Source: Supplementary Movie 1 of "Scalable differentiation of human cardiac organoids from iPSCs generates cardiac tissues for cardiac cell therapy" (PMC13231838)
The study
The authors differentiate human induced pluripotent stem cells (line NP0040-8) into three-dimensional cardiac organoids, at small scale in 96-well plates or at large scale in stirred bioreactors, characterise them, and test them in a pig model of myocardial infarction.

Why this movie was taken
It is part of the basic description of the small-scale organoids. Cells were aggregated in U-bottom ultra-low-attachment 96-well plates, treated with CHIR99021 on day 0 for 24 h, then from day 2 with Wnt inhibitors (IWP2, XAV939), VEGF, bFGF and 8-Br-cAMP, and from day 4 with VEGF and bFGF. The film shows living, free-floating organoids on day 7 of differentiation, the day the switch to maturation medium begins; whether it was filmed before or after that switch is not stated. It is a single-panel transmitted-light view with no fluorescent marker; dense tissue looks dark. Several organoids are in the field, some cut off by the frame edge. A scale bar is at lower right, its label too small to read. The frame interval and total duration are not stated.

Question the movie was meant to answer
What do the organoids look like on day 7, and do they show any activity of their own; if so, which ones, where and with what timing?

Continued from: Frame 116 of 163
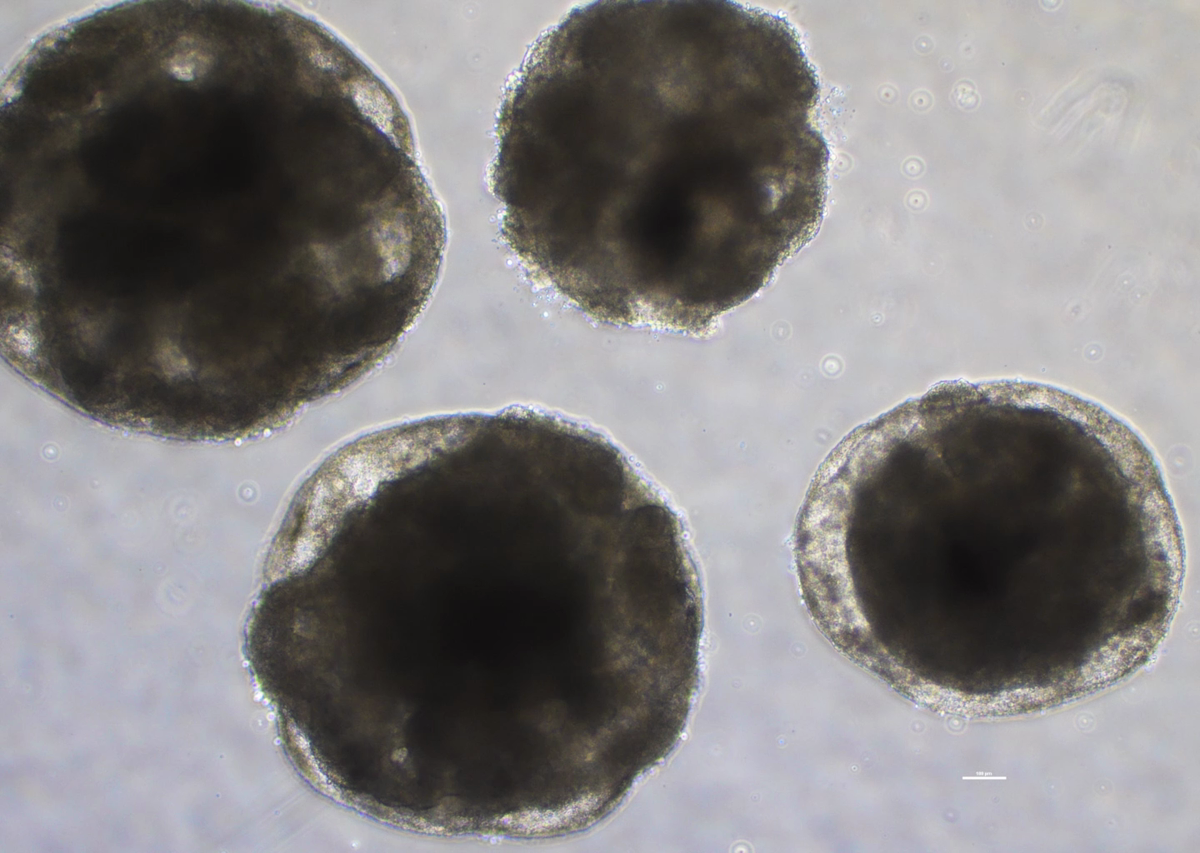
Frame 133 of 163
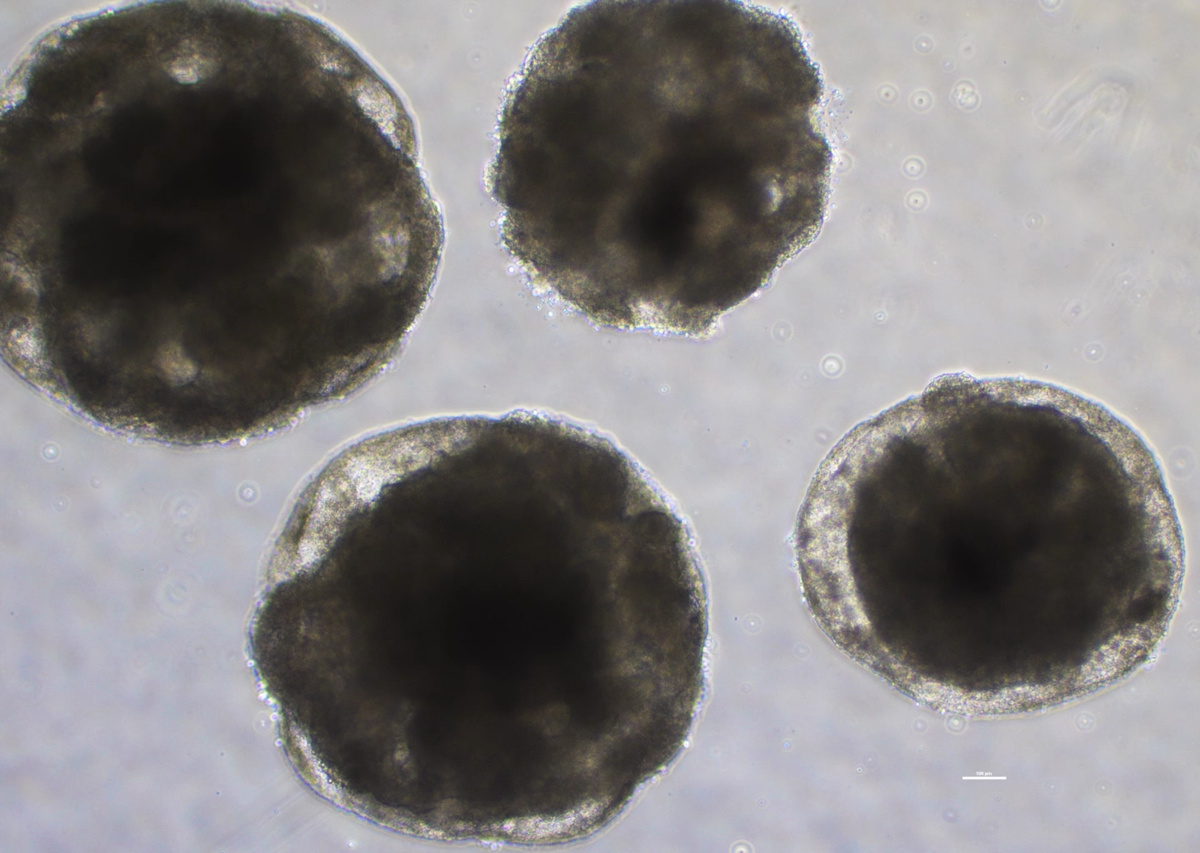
The central organoid fires a fifth time. It settles from its return stroke within the first few frames, rests, then jumps away from the upper-left neighbour in the last two or three frames, again about 32 frames after the previous onset. The deep lower landmark blurs while moving little and the wedge at the notch narrows, so the same coupled cells probably drive each cycle.

The upper-left organoid contracts first, while the central one is still at rest: its body lurches toward the ragged organoid, then the side facing that organoid draws in and its lower margin moves outward. Matching contractions began near frames 40 and 83, giving a steady cycle of about 43 frames and strengthening the case for its own, slower pacemaker. Its margin moves further as the central body starts, probably from added drag.

The ragged organoid reaches its fullest contraction early, then relaxes, its far flank returning outward over about ten frames. The rimmed organoid rises back toward its former position, stays shortened for much of the interval, then lengthens. Quick shortening and slower recovery in both fit active contraction followed by relaxation, though tilt could contribute to either outline.

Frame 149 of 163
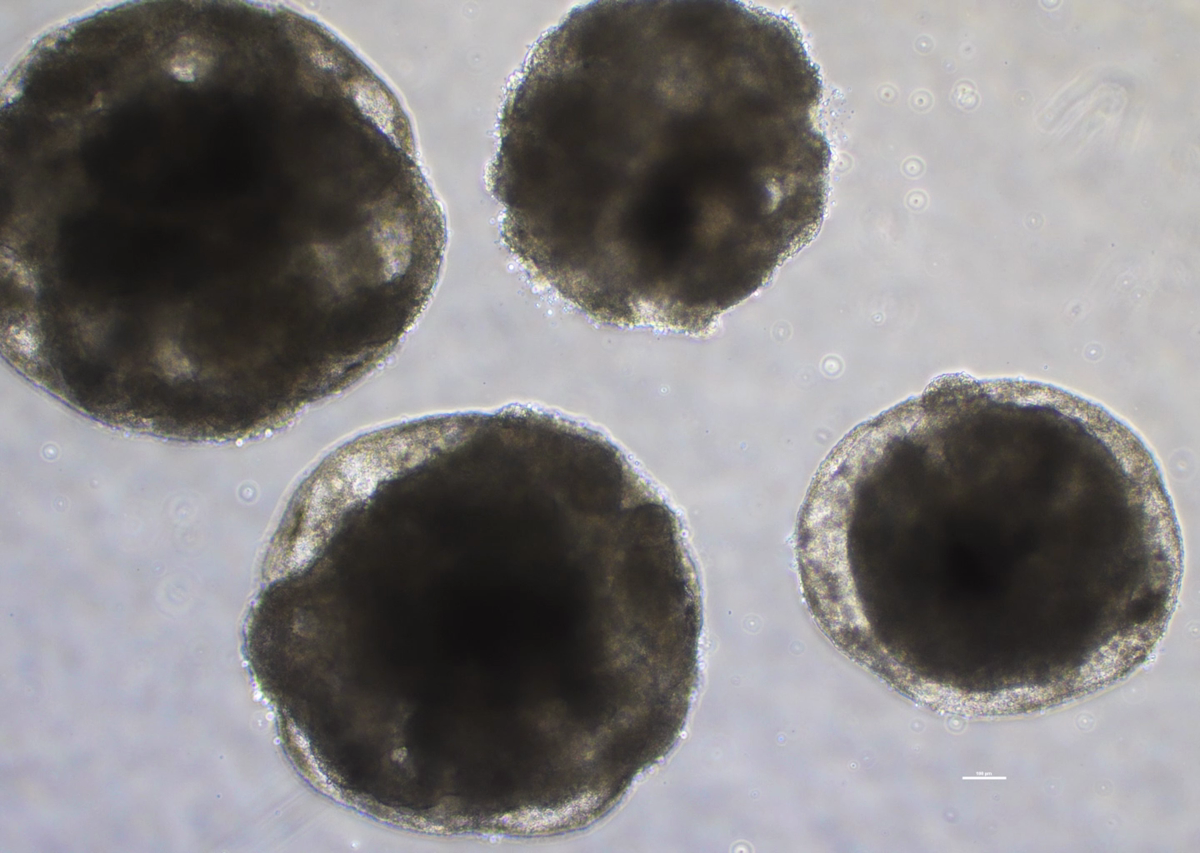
The central organoid completes its fifth outward stroke in the first few frames, creeps to its peak, and returns most of the way by the end, the return again about 32 frames after the last one. The same coupled cells probably carry each cycle. The clear wedge at the notch widens and the deep lower landmark sharpens with little movement, repeating the earlier deformation. The return builds over several frames and runs at about half the peak speed of the outward stroke. With the slight narrowing of the displaced body, this favours the outward stroke as active shortening and the return as elastic relaxation, though one view cannot prove it.

The upper-left organoid's lower margin reaches its furthest outward position early, then draws in through the rest of the interval while the side facing the ragged organoid moves out and settles. This is the relaxation of the beat that began just before the central stroke. Here it overlaps the central return, whereas the previous relaxation ran while the central body rested, so the phase keeps shifting between them.

The rimmed organoid finishes lengthening and then stays still. The ragged one rests until its far flank just starts to edge inward in the last two frames.

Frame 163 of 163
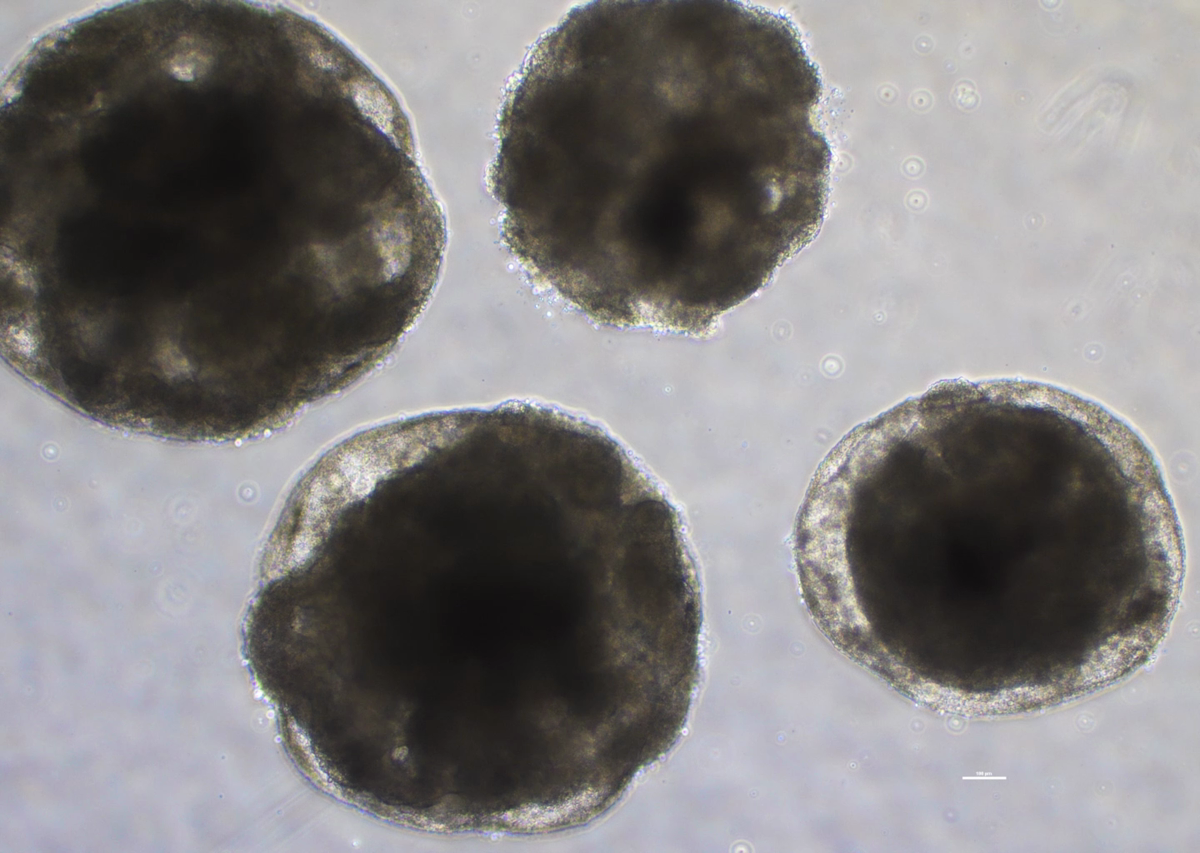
The rimmed and ragged organoids both beat again, which makes their own rhythms much more secure. The ragged one pulls its far flank in over the first few frames, holds, and is partly relaxed by the end. The rimmed one starts about three frames later: its upper pole drops, core and lower pole follow by less, and one flank edges outward. It then rises back to about half its peak displacement but stays shortened from pole to pole. Contractile cells in the core probably pull on the compliant rim, although tilt could contribute. The rimmed body repeats about every 40 frames and the ragged one about every 38; the ragged one, which first followed, now leads. Two bodies with a drifting order are unlikely to share one trigger.

The central organoid finishes its fifth return, rests, and just begins a sixth outward stroke in the last two frames, on its 31–32-frame schedule. The upper-left organoid holds its shape between beats.

Four organoids therefore probably keep separately timed rhythms. Real beat rates remain unknown without the frame interval, and the central body's outward stroke is probably, not certainly, the active one.

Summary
Cardiomyocytes in these week-old organoids probably already depolarise spontaneously, pass excitation through gap junctions and shorten together, pulling passive tissue along; voltage, calcium and cell identity are not seen. All four organoids move in repeating cycles. The central organoid moves away from its upper-left neighbour from about frames 5, 36, 67, 99 and 131, peaks near 13, 44, 76, 108 and 140, is half-way back near 20, 51, 83, 115 and 146, and starts a sixth stroke at 162. It cycles every 31–32 frames and is displaced by more than half for about 14–15. Its notch moves about three times as far as a deep lower landmark, so it deforms and probably tilts. The rimmed organoid jolts and shortens from pole to pole from about frames 32, 71, 111 and 152 (39–41 frames apart). The ragged organoid's far flank pulls in and its visible outline shrinks by a little over one percent from about frames 34, 72, 111 and 148 (37–39 apart), relaxing in between. The upper-left organoid draws in the side facing the ragged one and pushes its lower margin out from about frames 40, 83 and 126 (43 apart); an earlier beat was under way at the start. Without electrical contact between bodies, separate pacemaker groups best explain the four periods.

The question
On day 7 the organoids are rounded, compact bodies with differing clear compartments: a nearly complete rim, a broad crescent, scattered pockets, or almost none (frame 1). All four show rhythmic activity of their own. The central one swings as a whole (compare frames 66 and 76), the rimmed one shortens between its poles (70 and 74), the ragged one contracts at its far flank (70 and 78), and the upper-left one draws in its facing side (82 and 88). The central body is fastest, then ragged, rimmed and upper-left, and their phases slide past one another. Beating at day 7 agrees with earlier monolayer and bioreactor cultures using a related protocol, including this line (PMC6831300). Unknown frame timing prevents beat rates. The central outward stroke is probably the active shortening, because it is about twice as fast as the return and the body narrows slightly.

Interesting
The central organoid stays displaced, and the rimmed one shortened, for more than two fifths of each cycle. This could mean prolonged calcium release or slow relaxation in immature cells, or, for the central one, a floating body slow to recoil. I am confident of the timing, not its cause; simultaneous calcium and voltage imaging with a known frame rate, in free and gently held organoids, would separate these.

Motion is concentrated in parts of each organoid. Cardiomyocytes may occupy patches, with clear compartments moving passively, but tilt could imitate this; moderate confidence. Volumetric calcium imaging followed by troponin T and endothelial staining of the same organoids would test it.

The neighbours are weakly coupled by mechanics but not by rhythm. When the central body moves off, the resting upper-left one follows slightly without deforming, yet each keeps its period. Passive drag is my reading, with good confidence; separating neighbours should abolish the nudge and leave the beats. Whether the different periods reflect cell composition is a guess from four bodies, which sectioning many organoids after recording their rates could test.

